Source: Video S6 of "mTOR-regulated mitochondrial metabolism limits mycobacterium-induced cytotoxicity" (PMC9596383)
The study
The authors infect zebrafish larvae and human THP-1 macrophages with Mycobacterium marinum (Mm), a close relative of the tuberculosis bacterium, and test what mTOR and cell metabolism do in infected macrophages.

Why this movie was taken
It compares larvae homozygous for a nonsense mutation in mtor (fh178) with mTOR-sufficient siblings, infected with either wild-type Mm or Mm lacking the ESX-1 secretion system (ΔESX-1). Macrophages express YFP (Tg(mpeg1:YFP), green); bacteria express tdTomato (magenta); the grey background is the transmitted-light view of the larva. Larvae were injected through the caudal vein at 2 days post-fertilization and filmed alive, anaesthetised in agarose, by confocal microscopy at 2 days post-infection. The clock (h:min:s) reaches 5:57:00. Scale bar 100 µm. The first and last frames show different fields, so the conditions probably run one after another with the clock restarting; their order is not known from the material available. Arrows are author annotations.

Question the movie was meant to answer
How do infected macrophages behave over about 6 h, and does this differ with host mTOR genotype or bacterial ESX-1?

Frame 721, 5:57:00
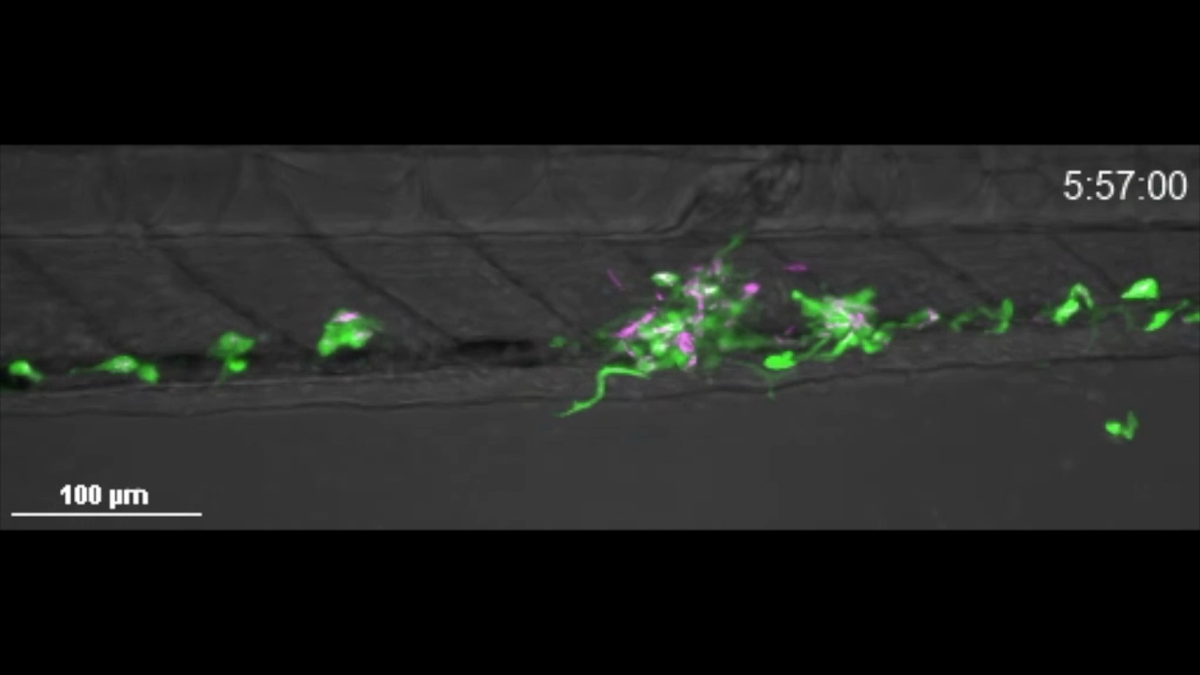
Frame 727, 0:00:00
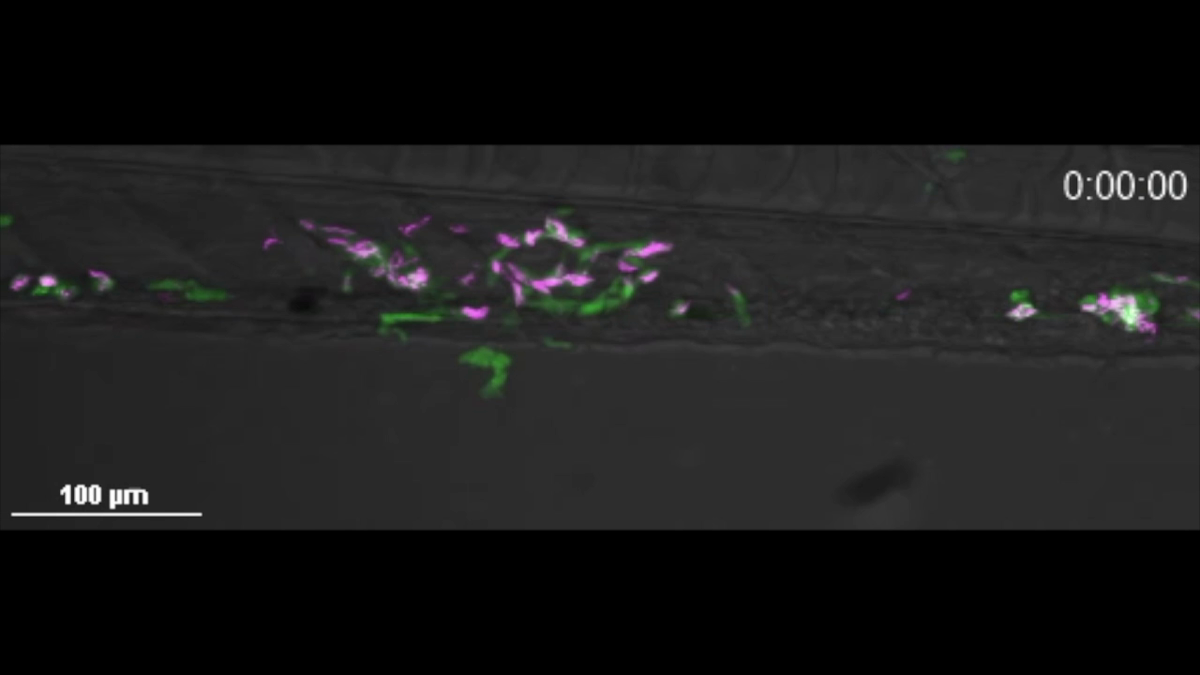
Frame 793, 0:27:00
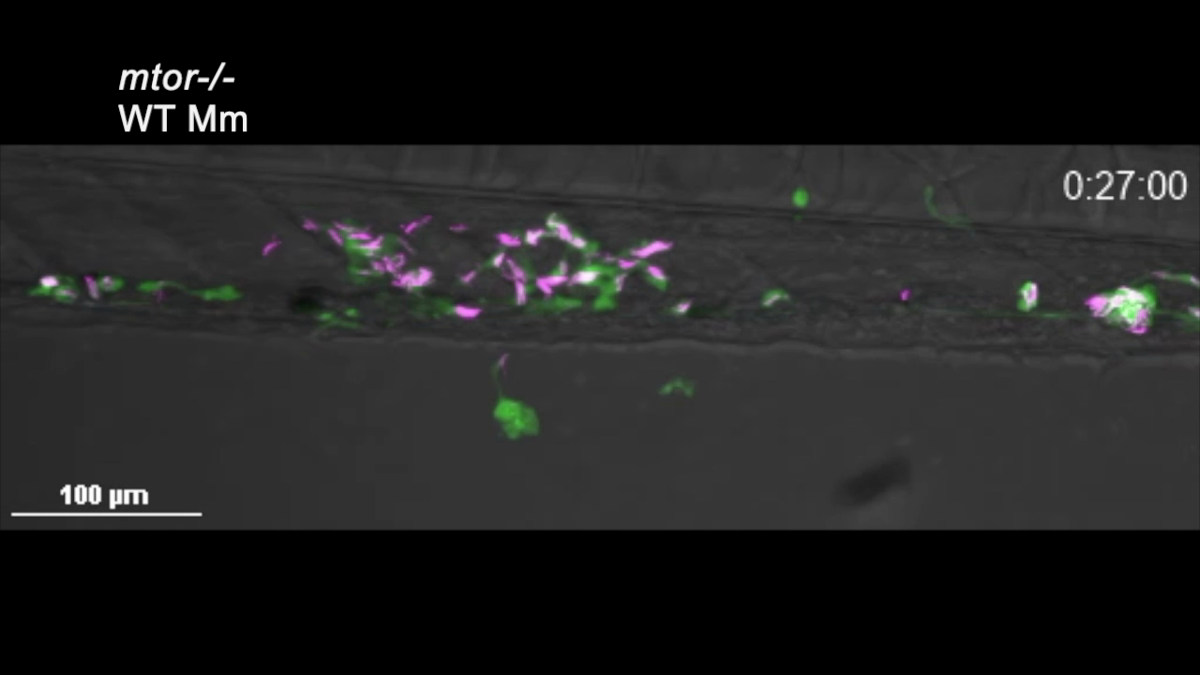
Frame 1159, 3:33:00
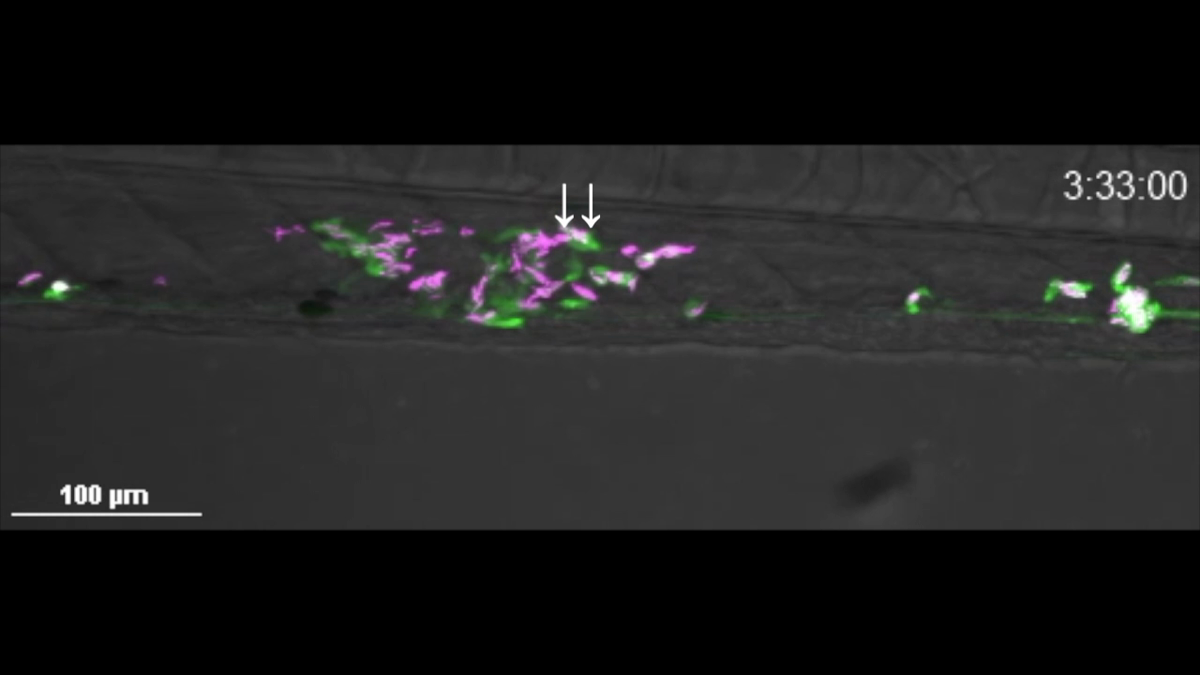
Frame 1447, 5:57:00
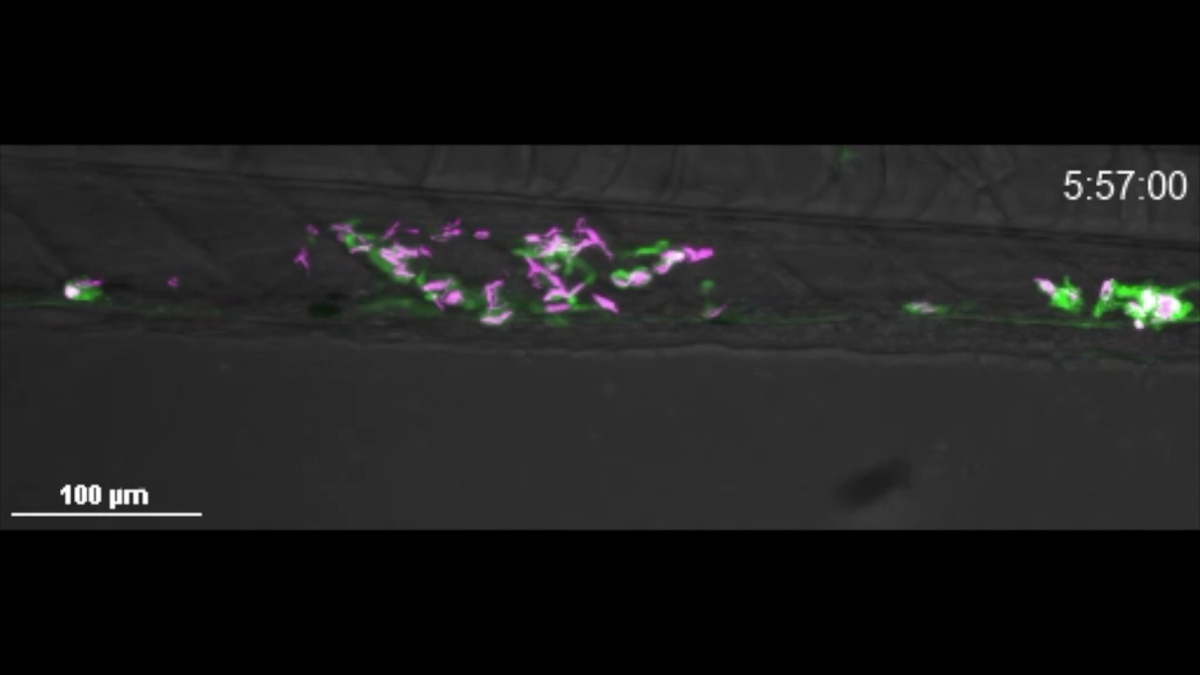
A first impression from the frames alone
Host losses recur one after another in a small part of the same focus, suggesting local serial death. Seen: the three marked sites, with cover lost at about 0:57-1:03, 2:15-2:30 and 3:51-3:57, lie within a few tens of micrometres of each other. The other half of the focus and the compact focus along the vein largely keep their YFP. Between losses, YFP-positive cells or processes touch or wrap bacteria in this region. Established from other work: macrophages that ingest dead infected cells or large bacterial loads can themselves be killed. Inference: bacteria freed by one host may overload the next, so deaths would depend on each other in space and time rather than being random across an mTOR-deficient larva. The authors may have arrowed only the clearest events, so clustering is not established.

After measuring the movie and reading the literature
Neighbouring infected macrophages vanish, but no proven chain
In one zebrafish larva lacking mTOR, three marked losses of infected immune cells fall within about 25 micrometres of each other over three hours, but neither of the two links needed for a chain of deaths could be shown and one is unlikely.

What cannot be tested comes first: this movie has no death marker, one macrophage colour and one flattened view, so it cannot show which host held which bacteria or that a vanished host died.

Macrophages lacking mTOR die easily when they carry Mycobacterium marinum. The first reader saw that the authors' arrows in one mutant larva fall close together and asked whether each death sets off the next.

The three marked episodes are there, at about 0:57, 2:15-2:30 and 3:54, lying 18-24 um apart. Two of three are clear. The second is partial: a YFP body stays beside the bacteria, and tracking them gives no sharp drop.

Losses are not confined to the arrows. Another host loses its YFP in the same interval as the first, although the whole field also changes then. A strict detector found 16 candidates in the focus, 5 of 16 in the right part that holds 44% of the bacteria. Many look like mobile cells leaving. Nearest-neighbour spacing fits bacterial load (p=0.19), and 9 of 9 space-time tests were negative. Two measurements lean the other way: mean pair distance among candidates (p=0.07) and the tightness of the arrowed sites themselves (p=0.04), which the authors chose. With so few points, a weak chain effect could be missed.

A chain needs two links; 0 of 2 are shown. The third host covered its arc of bacteria before the first loss, so that link is unlikely, though its process later touched freed bacteria. The first link is possible: YFP from a neighbour reaches the freed cluster, rounds up on it and thins 80-90 min later. Across this and two other movies I followed four re-covered clusters; 3 of 4 kept YFP to the end, including the arrow-2 site here (about 3 h), one in the other mutant movie and one in the 2DG movie. At arrow 2 the cover may be the same cell throughout.

Separate deaths of sensitised cells in a crowded focus is the simplest account, about 65% likely; independence is inferred. The paper reports such deaths, their lower burden and ESX-1 dependence, but I found no analysis of position or order in the parts read. Figure 5, which plots the 2DG time-lapse, was not opened.

Serial killing through uptake of dead infected cells is published for human macrophages (PMC5319838), and a preprint in this fish model measures corpse fate directly (PMC12893048). What remains is one possible handover in one larva.

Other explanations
1. One chain step, arrow 1 to arrow 2 (about 15%). For: YFP from the arc reaches the right side of the freed cluster (frames 861-931), rounds up and thins about 80-90 min later. Against: projection, one macrophage colour, the right-hand bacteria may not have been in host 1, and loss 2 is partial.
2. Full three-step chain (under 5%). For: the third host's process touches the arrow-1 bacteria, so later uptake is not excluded. Against: its arc bacteria were covered before loss 1.
3. Movement, rounding or focus rather than death (about 10-15% overall; higher for arrow 2, where the lasting YFP body may be the same cell; likely for many detector candidates). For: checks. Against, for arrow 1: patchy cell and scattered bacteria.
4. A shared trigger for the two losses at 0:57 (about 5%). For: same interval. Against: nearby covered bacteria at the right of the arc stay covered.
5. Display artefact (about 3%). For: background drift 44-65 and the whole-field change at 841-846. Against: losses are local and lasting. Near-identical successive frames are repeated time points.

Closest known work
Nearest opened: PMC5319838 (Mahamed 2017, passages): human macrophages that take up Mtb-laden dead cells are very likely to die, a death cascade. Same idea; differs in being in culture, Mtb, cells tracked singly.
PMC12893048 (2026 preprint, passages): same fish model; 8 of 55 infected macrophages underwent apoptosis in 6 h and all 8 were engulfed; dying mTOR-deficient cells more often fail to be engulfed. It measures corpse fate directly.
PMC9596383, source, passages: reports the deaths, not their order.
Abstracts only: PMC4509513, PMC3019512, PMC4819607: uptake of dying infected macrophages, or its failure, in mycobacterial granulomas.
Left as new: at most one possible handover in one mutant larva.

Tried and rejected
Region-wide YFP/tdTomato ratio: dominated by movement. Loose detector: 82 hits in mtor-/- WT and 58 in mtor+ WT, rejected as non-specific. Strict detector: 17 in mtor-/- WT against 1, 0 and 1 in the other three clips; not used as a death rate because display scaling and baseline cover differ, and it misses arrow 1, a case I can see. Knox and nearest-neighbour tests: few points and false positives, so a negative result is weak. Tracking the arrow-2 cluster found no sharp loss, which weakens arrow 2 as a death. An earlier draft called the candidates mostly central; it is 8 of 16.

